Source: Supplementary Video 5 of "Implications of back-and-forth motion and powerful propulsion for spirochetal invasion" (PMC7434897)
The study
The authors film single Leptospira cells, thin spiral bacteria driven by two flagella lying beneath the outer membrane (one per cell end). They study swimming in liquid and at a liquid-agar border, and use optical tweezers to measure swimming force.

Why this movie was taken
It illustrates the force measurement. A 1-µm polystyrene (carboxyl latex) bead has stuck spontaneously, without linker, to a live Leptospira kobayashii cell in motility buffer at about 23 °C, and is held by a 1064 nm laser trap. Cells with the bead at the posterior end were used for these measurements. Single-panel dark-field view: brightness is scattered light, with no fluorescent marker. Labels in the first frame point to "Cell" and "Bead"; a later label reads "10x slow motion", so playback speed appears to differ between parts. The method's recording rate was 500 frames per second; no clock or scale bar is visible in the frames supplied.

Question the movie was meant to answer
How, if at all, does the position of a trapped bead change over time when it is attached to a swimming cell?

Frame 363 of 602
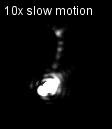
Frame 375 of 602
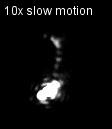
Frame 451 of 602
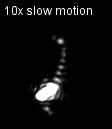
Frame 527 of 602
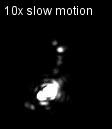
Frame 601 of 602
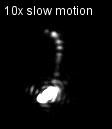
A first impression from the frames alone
The cell body appears to thread forward past the trapped bead: one arm lengthens as the other shortens. Seen: the longer arm's tip moves outward by roughly two turn spacings while the bead stays near rest, and the shorter arm goes from two spots well clear of the bead to little beyond the glare. More turns become visible between bead and tip (583, 601) at nearly unchanged spacing. Established: surface-bound beads can move along Leptospira, because outer-membrane adhesins are mobile. Inference: the contact is a sliding one on a fluid outer membrane, so the cell can swim through its attachment and the trap reads slip friction, not full thrust. Tilt of the arm contributes to some of the reach.

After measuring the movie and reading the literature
Trapped bead slides along a swimming spiral bacterium
Late in the movie, one spiral bacterium appears to creep about one micrometre past the bead held by the laser, so its front part gets longer and its rear part shorter while the bead barely moves; the authors already say, and show in another movie, that such beads can move along the cell.

A Leptospira cell with a bead stuck partway along its body is held by a laser. In the last 75 frames the longer arm grows and the shorter arm shrinks. I asked whether the cell truly threads past the bead. This is one cell and one episode, and no 3D tracking exists to remove tilt.

The change is there. Long-arm reach rises from 51.8 to 63.0 px while the short arm's largest visible reach falls from about 30-32 to 21-24 px. The bead stays within about 1-1.5 px of rest, with no mean forward shift. Untilting a fixed arm would widen the spacing of its turns by about 20%; the spacing narrowed slightly, to 0.935 of its start (0.90-0.97). Several measurements weigh against a full two-turn advance. The window starts at a local low, so from frames 451-500 the gain is about one turn and the short arm hardly changes. The short arm loses less than the long arm gains. Across ten epochs the arms moved oppositely in 7 of 9 steps, and their slow anticorrelation vanishes after differencing.

Other movies help. In Video 4 an untrapped bead passes along a cell, one arm shrinking from 48 to 24 px as the other emerges to 34-36 px. In Video 7 a free swimmer tows an end-attached bead at constant arm length. So 1 of 2 opened movies repeats it.

Sliding is the best reading, at about 0.8. That mobile outer-membrane components carry it is established for Leptospira by work cited in checks, but untested here. The stronger idea, that the trap reads slip friction instead of thrust, is not shown. During the late slide the load is near zero. During the single earlier pull the long arm also grew, from 52 to 61 px, and partly fell back on release, which sliding, bending or tilt could all give.

The source paper largely anticipates the finding. It says that linker-free beads moved along cells, shows it in Video 4, and therefore used posterior beads for force. Fig. 3D plots this recording at about frames 227-482 and stops before the flagged interval. Its force balance, Methods and 24 single curves in Fig. S1 carry no sliding term or arm length. What is left is a small caveat: this illustrative trapped cell itself seems to slide through its bead.

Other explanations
1. Tilt or refocusing with a fixed contact. 0.12 as sole cause, likely as a contribution. For: unbalanced length; arm dims out of focus in 240-290; the start is a local minimum. Against: the reach ratio of 1.205 needs spacing to widen equally, and it narrowed to 0.935 (0.90-0.97). That spacing comes from few spots at the start and misses defocused turns.
2. Hook/spiral change or end gyration. 0.06 as sole cause. For: abrupt tip change at 519-521 and the 39 Hz wobble. Against: growth continues through several wobble cycles and adds turns between bead and tip.
3. Bead rolling spirally around the helix: a form of sliding that these pixels cannot separate from straight sliding.
4. Splice, saturation or display artefact, 0.02: no repeated frames inside the slow-motion part and arms measured outside the saturated core.

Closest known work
PMC7434897 (source, opened; nearest): same species, beads and recording; reports bead movement along an untrapped cell (Video 4). Left as new: only that this one trapped cell seems to do the same, after the plotted interval, without appearing in the force balance.
PMC8837006 (opened): review by the same group; cites Charon 1981 for bead movement along the cell by mobile outer-membrane components and Tahara 2018 for crawling; end gyration near 50 Hz. Same mechanism; no trapped-bead sliding in the passages read.
PMC7419657 (opened): crawling as slip-less motion through adhesins free to move on the outer membrane; a surface, not a bead.
Charon 1981 and Tahara 2018 known only through these citations, not opened.

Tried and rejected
Contact alternating between firm hold and slip: dropped, because the long arm also grew in the one pull (52 to 61 px). Per-frame short-arm reach as a length: rejected, since the arm gyrates out of focus (at the floor in 403-420 without long-arm growth); window maxima used. Whole-movie anticorrelation as proof: reduced to support (circular-shift 0.03; differencing not significant; 7 of 9 epochs). Saturated-blob centroid of the bead: replaced by template matching. First radial tracing of Video 4 merged neighbouring beads; replaced by sector tracing. Turn counts alone: defocused frames lose spots, so spacing and path length were added. Searches returned no direct report of trapped-bead sliding on spirochetes.

